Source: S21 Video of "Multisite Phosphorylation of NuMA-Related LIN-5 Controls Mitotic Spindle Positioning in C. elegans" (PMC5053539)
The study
The authors change phosphorylated residues of LIN-5, a NuMA-related cell division protein, by CRISPR/Cas9 in C. elegans, and test what each change does to cell division and to the spindle in early embryos.

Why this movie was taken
It is one of a set comparing meiotic embryos with wild type LIN-5, depleted LIN-5 or altered LIN-5. Here threonines 168 and 181 are replaced by aspartic acid, intended to mimic phosphorylation. The mother carried this allele over egfp::lin-5 and was injected with egfp dsRNA to remove the tagged, functional LIN-5. Magenta is GFP::tubulin (spindle microtubules); gray is mCherry::DHC-1 (dynein heavy chain). Single merged panel, live wide-field imaging, 100x lens, 20°C; a Gaussian-blurred copy was subtracted from the images. Anterior is to the left. Frames are 10 s apart (20 frames, about 3 min), played at 4 frames per second. No scale bar or clock is visible in the first and last frames.

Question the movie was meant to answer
How do the meiotic spindle and dynein behave over time in an embryo with this altered LIN-5?

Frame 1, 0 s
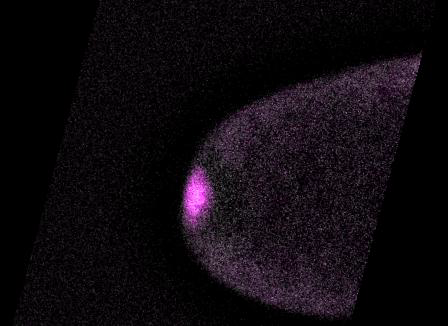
This is the anterior end of a newly fertilised *C. elegans* egg during female meiosis, with its spindle lying flat against the cortex. This spindle has no centrosomes; motors and microtubule-severing katanin help shape it around the chromosomes. Other work shows that kinesin-1 brings it to the cortex. After anaphase-promoting complex activation it shortens, dynein gathers at its poles with LIN-5 and ASPM-1, and it turns end-on to the cortex. One chromosome set can then be discarded in a small polar body, leaving most of the cytoplasm to the egg.

LIN-5 links dynein to its sites of action, and its loss disturbs this rotation (PMC8963883). With tagged LIN-5 targeted by RNAi, the embryo should depend mainly on the T168D/T181D protein, so the movie tests whether that form supports dynein recruitment to the poles and rotation.

The spindle has not rotated: GFP::tubulin forms a compact, tapered body about twice as long as wide, its long axis parallel to the membrane. That fits metaphase or early shortening, although without a chromosome marker neither the stage nor meiosis I versus II is certain. Most dynein is diffuse in the cytoplasm, with only a faint pool over the spindle, roughly a tenth above its immediate surroundings, and no polar enrichment.

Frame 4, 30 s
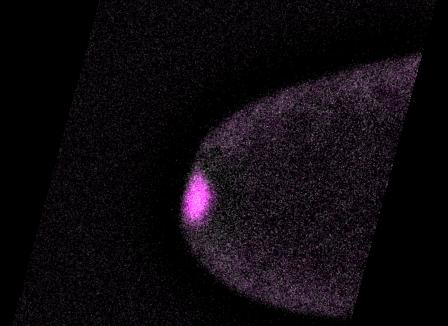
The spindle is gaining microtubule signal while it still lies along the anterior cortex, so rotation has not begun. Its GFP::tubulin signal rises by more than half over these 30 s, climbing at every frame, and its body widens by about a tenth, while its length falls little if at all. In electron tomography of wild-type oocytes, microtubule number nearly doubles between metaphase and early anaphase (PMC8225387), so this could be the start of that build-up. The spindle drifting into focus or rolling slightly would also make it look broader and brighter.

One end is now blunter than the other, but neither has swung inward, so this may be uneven compaction or tilt in depth. mCherry::DHC-1 does not follow the tubulin: its faint signal over the spindle is unchanged, with no accumulation at either pole. If this is still metaphase, that is expected and does not show that the phosphomimetic protein fails to recruit dynein.

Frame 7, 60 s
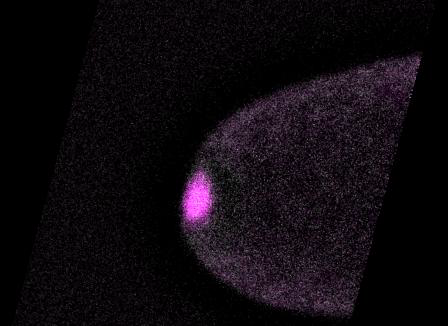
The spindle is still in its parallel, pre-rotation state, with continued compaction possible but not established. GFP::tubulin is slightly denser and more evenly distributed through the spindle body, which has one broad and one tapered end, but any loss of length is no larger than the change between neighbouring frames. The spindle rocked slightly around 40–50 s, its tapered end leaning toward the cytoplasm by about ten degrees, then mostly settled back by 60 s. Such a reversible tilt probably reflects loose cortical tethering or cytoplasmic movement rather than dynein-driven rotation, in which one pole should keep approaching the cortex as the other swings inward.

mCherry::DHC-1 is still barely above the cytoplasm over the spindle and has no polar focus. The tubulin-poor zone beside the spindle is not good evidence of microtubule clearance, since blur subtraction can create such a halo. Without a cell-cycle marker, this minute of waiting fits metaphase or early shortening as well as delayed rotation, so the phosphomimetic LIN-5 has still not been tested.

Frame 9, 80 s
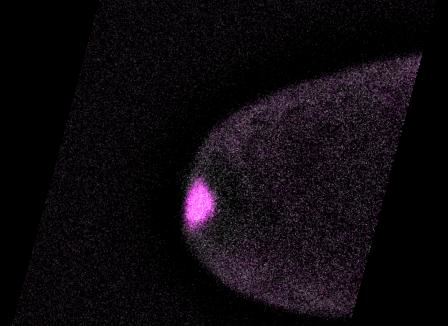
Dynein is starting to build up along the whole spindle. mCherry::DHC-1 over the spindle rises clearly above the surrounding cytoplasm between 60 and 80 s, and in the merge this shows as a paler spindle body. The signal covers the body broadly and forms no polar focus. GFP::tubulin gains about a third over the same 20 s, so new microtubules may simply offer more binding sites, although sharper focus could lift both signals. Tubulin bleed-through is an unlikely sole cause, because tubulin had already nearly doubled by 60 s with no change in dynein. In the paper's wild-type and LIN-5-depleted embryos dynein also decorates the spindle body at this kind of stage, so this pool does not report LIN-5 function.

The spindle's cytoplasmic side bulges into a blunt corner by 80 s, making it more kite-shaped. Its length changes by only about 5%, within frame-to-frame variation, so shortening is not established. Rotation is not either: the long axis still runs mostly along the cortex and neither pole has moved inward. The bulge could be an early swing or a tilt in depth.

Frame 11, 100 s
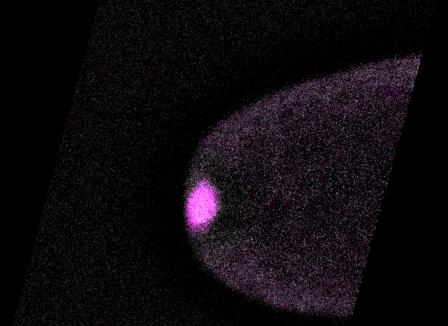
The spindle keeps loading dynein along its body but has not committed to rotation. mCherry::DHC-1 over the spindle edges up again and now slightly exceeds even the bright deep cytoplasm, still spread through the body with no focus at either pole. The pole that had pointed along the cortex in a taper leans slightly into the cytoplasm, by about ten degrees at 90 s, while the opposite pole stays near the membrane. By 100 s much of that lean has relaxed, leaving a tilt of only a few degrees more than at 80 s. This resembles the earlier rocking, so cytoplasmic movement or loose tethering explains it as well as dynein pulling one pole to the cortex.

The GFP::tubulin body becomes a stouter oval as its ends blunt, yet it is no shorter than at 80 s. Microtubule signal is still rising, so the spindle is probably gaining or concentrating polymer before it shortens. Because the dynein so far is a whole-spindle pool, the phosphomimetic LIN-5 has neither shown nor failed to show polar recruitment.

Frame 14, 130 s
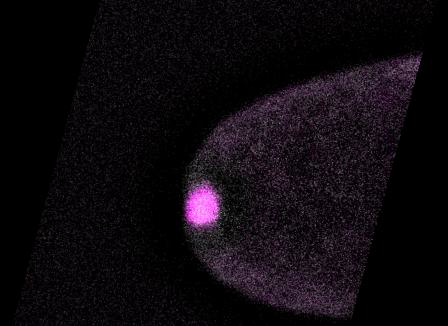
The spindle has now clearly compacted, probably entering the shortening that accompanies rotation in wild-type meiosis. The GFP::tubulin body loses about 15% of its length, more than half of that by 110 s, and broadens by about a tenth into a plump oval only a quarter longer than wide, still pressed against the anterior cortex. Its tubulin signal rises by about a fifth, so loss of polymer is not what shortens it at this point. Tomography of wild-type spindles points to many more, shorter microtubules during this change and argues against simple inward sliding (PMC8225387). A pole swinging in depth would also foreshorten the spindle.

At 120 s a blunt corner points toward the cytoplasm, but it has rounded off by 130 s, so it does not establish a sustained swing. The remaining long axis still runs roughly along the cortex. mCherry::DHC-1 over the spindle body is near the highest level seen so far, filling the body evenly rather than gathering at its ends. Dynein is therefore present on the spindle, but the polar recruitment that depends on LIN-5 is not yet visible.

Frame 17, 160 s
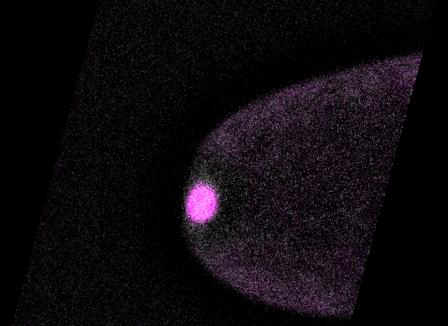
The spindle keeps compacting slowly, now in both dimensions, but it still has not clearly rotated. Its GFP::tubulin body loses somewhat under a tenth of both length and width over these 30 s, and the dimmer fringes at both ends retract, leaving a smoother, sharper-edged oval by 160 s. Total tubulin signal has stopped rising and levels off, so microtubule gain and loss are probably balanced while outlying polar microtubules are lost, although a change of focus or a pole turning in depth could sharpen and shorten it too.

The remaining long axis still runs mostly along the anterior cortex. At 160 s one end leans slightly toward the cytoplasm, but the lean is no larger than earlier reversible rocking, so it is not evidence of dynein pulling.

mCherry::DHC-1 on the spindle body reaches its plateau around 140 s, with about twice the excess over its surroundings that it had in the first minute. It stays spread through the body without brighter ends. The haze beside the spindle is no brighter than the peripheral cytoplasm elsewhere. Compaction and dynein loading thus proceed with the phosphomimetic LIN-5, while polar recruitment and rotation are still not seen.

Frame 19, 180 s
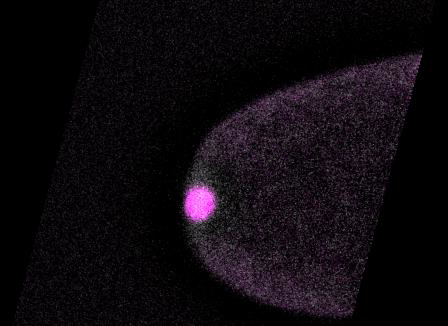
Dynein is leaving the spindle without first collecting at the poles. mCherry::DHC-1 over the body loses about a third of its excess above the surroundings, nearly all between 160 and 170 s, and neither end becomes brighter. GFP::tubulin stays equally dense at its peak, so a loss of focus alone does not explain this. In the paper's wild-type embryo, the same pool moves to bright caps at both poles within about 10 s as the spindle nears this degree of compaction; in the LIN-5-depleted embryo it fades from the body with no caps. This embryo so far resembles the depleted one, which suggests that the phosphomimetic LIN-5 recruits dynein to poles poorly.

The spindle meanwhile shortens by another tenth, about two thirds of it after 170 s, while its width barely changes, leaving it almost round and pressed to the cortex. Total tubulin falls by about a tenth, so microtubules are probably now being lost. No pole visibly swings inward, though with the axis this hard to read a turn in depth could be hidden, and no anaphase separation is visible.

A faint dynein haze brightens slightly beside both ends, near the cortex, without condensing into foci. It may be a loose pool released from the spindle.

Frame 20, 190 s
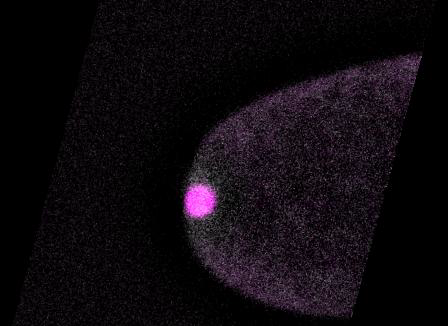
The spindle ends the movie compacted and almost round, tight against the anterior cortex, with its dynein largely gone and no visible anaphase. mCherry::DHC-1 over the body falls further, back to about the level of the first minute, and no polar cap has formed. The wild-type spindle of the same paper already carries bright dynein at both poles at this length, so polar recruitment probably fails or is delayed with phosphomimetic LIN-5. One embryo cannot show how consistent this is. The slight dynein haze beside the spindle persists as a loose zone near the cortex.

The GFP::tubulin body changes shape only within frame-to-frame variation, while its total signal keeps falling, as expected if microtubules are being lost after early anaphase (PMC8225387). Over the whole sequence it went from about twice as long as wide to nearly isotropic, so major compaction can occur here. Dynein is thought to exert inward force, since its acute removal lengthens the spindle (PMC8963883), so some dynein activity, residual wild-type LIN-5 or dynein-independent shortening could all contribute.

No pole has been seen swinging to the cortex. In the wild-type embryo the turn comes in the 40 s after dynein caps appear, so this recording may stop before rotation could be judged, and chromosome separation never reveals the final axis.

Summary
A *C. elegans* egg discards chromosomes through a small acentrosomal spindle at its cortex. In wild-type meiosis this spindle shortens after anaphase-promoting complex activation, dynein gathers at its poles with LIN-5 and ASPM-1, and it turns end-on as chromosomes separate. Here the spindle begins as a tapered GFP::tubulin body about twice as long as wide, parallel to the anterior cortex (0 s). Its tubulin signal climbs more than threefold by 140 s, with small reversible tilts around 40–50 s and 90 s. Shortening is clear from about 100 s and continues to 190 s, when the spindle is nearly round, about two thirds of its starting length and about a quarter wider. mCherry::DHC-1 is faint on the spindle for the first minute, builds up along the whole body from about 70 s, peaks around 140 s and drops after 160 s, without ever brightening at the poles. Tubulin signal also falls after 160 s. The spindle stays at the cortex, with no visible pole swing or anaphase separation.

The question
Dynein still loads onto the spindle with phosphomimetic LIN-5, but it does not gather at the poles (compare 60, 140, 170 and 190 s). The paper's wild-type embryo has the same whole-spindle pool, which shifts to bright polar caps within about 10 s when the spindle has compacted to this length. The LIN-5-depleted embryo also has the whole-spindle pool, and loses it without caps. The phosphomimetic embryo therefore looks like the depleted one up to 190 s, which suggests that this form supports polar dynein recruitment poorly or late. Compaction goes ahead. Rotation is not shown, but the wild-type turn follows the caps by up to 40 s, so the recording may end too early to call it failed. These are single embryos, residual LIN-5 is unmeasured, and a turn in depth could be hidden in the round spindle.

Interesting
1. Dynein on the spindle body rises and falls separately from dynein at the poles. Because the body pool also appears in the LIN-5-depleted embryo, it probably binds microtubules or chromosomes without LIN-5, and only the handover to the poles needs it. I am fairly confident of the pattern, less of the cause. LIN-5 that cannot be phosphorylated at T168 and T181, imaged through anaphase, would help show whether dephosphorylation permits the handover.

2. Tubulin rises while the spindle hardly shortens, keeps rising as shortening begins, then falls as it rounds up. Tomography of wild-type spindles finds microtubule number nearly doubling into early anaphase and then dropping (PMC8225387), so this may be the same change in nucleation and turnover. My confidence is moderate, because drift into focus could add to the early rise. Three-dimensional imaging with a chromosome marker would test it.

3. A faint mCherry::DHC-1 haze near the cortex beside both spindle ends grows from about 170 s, just as the spindle body loses dynein. It could be released dynein lingering nearby, or cytoplasm refilling space as the spindle shrinks. My confidence that it increases is moderate, since it is only a few percent above peripheral cytoplasm in the unsubtracted signal. Comparison with an inert mCherry would separate these.

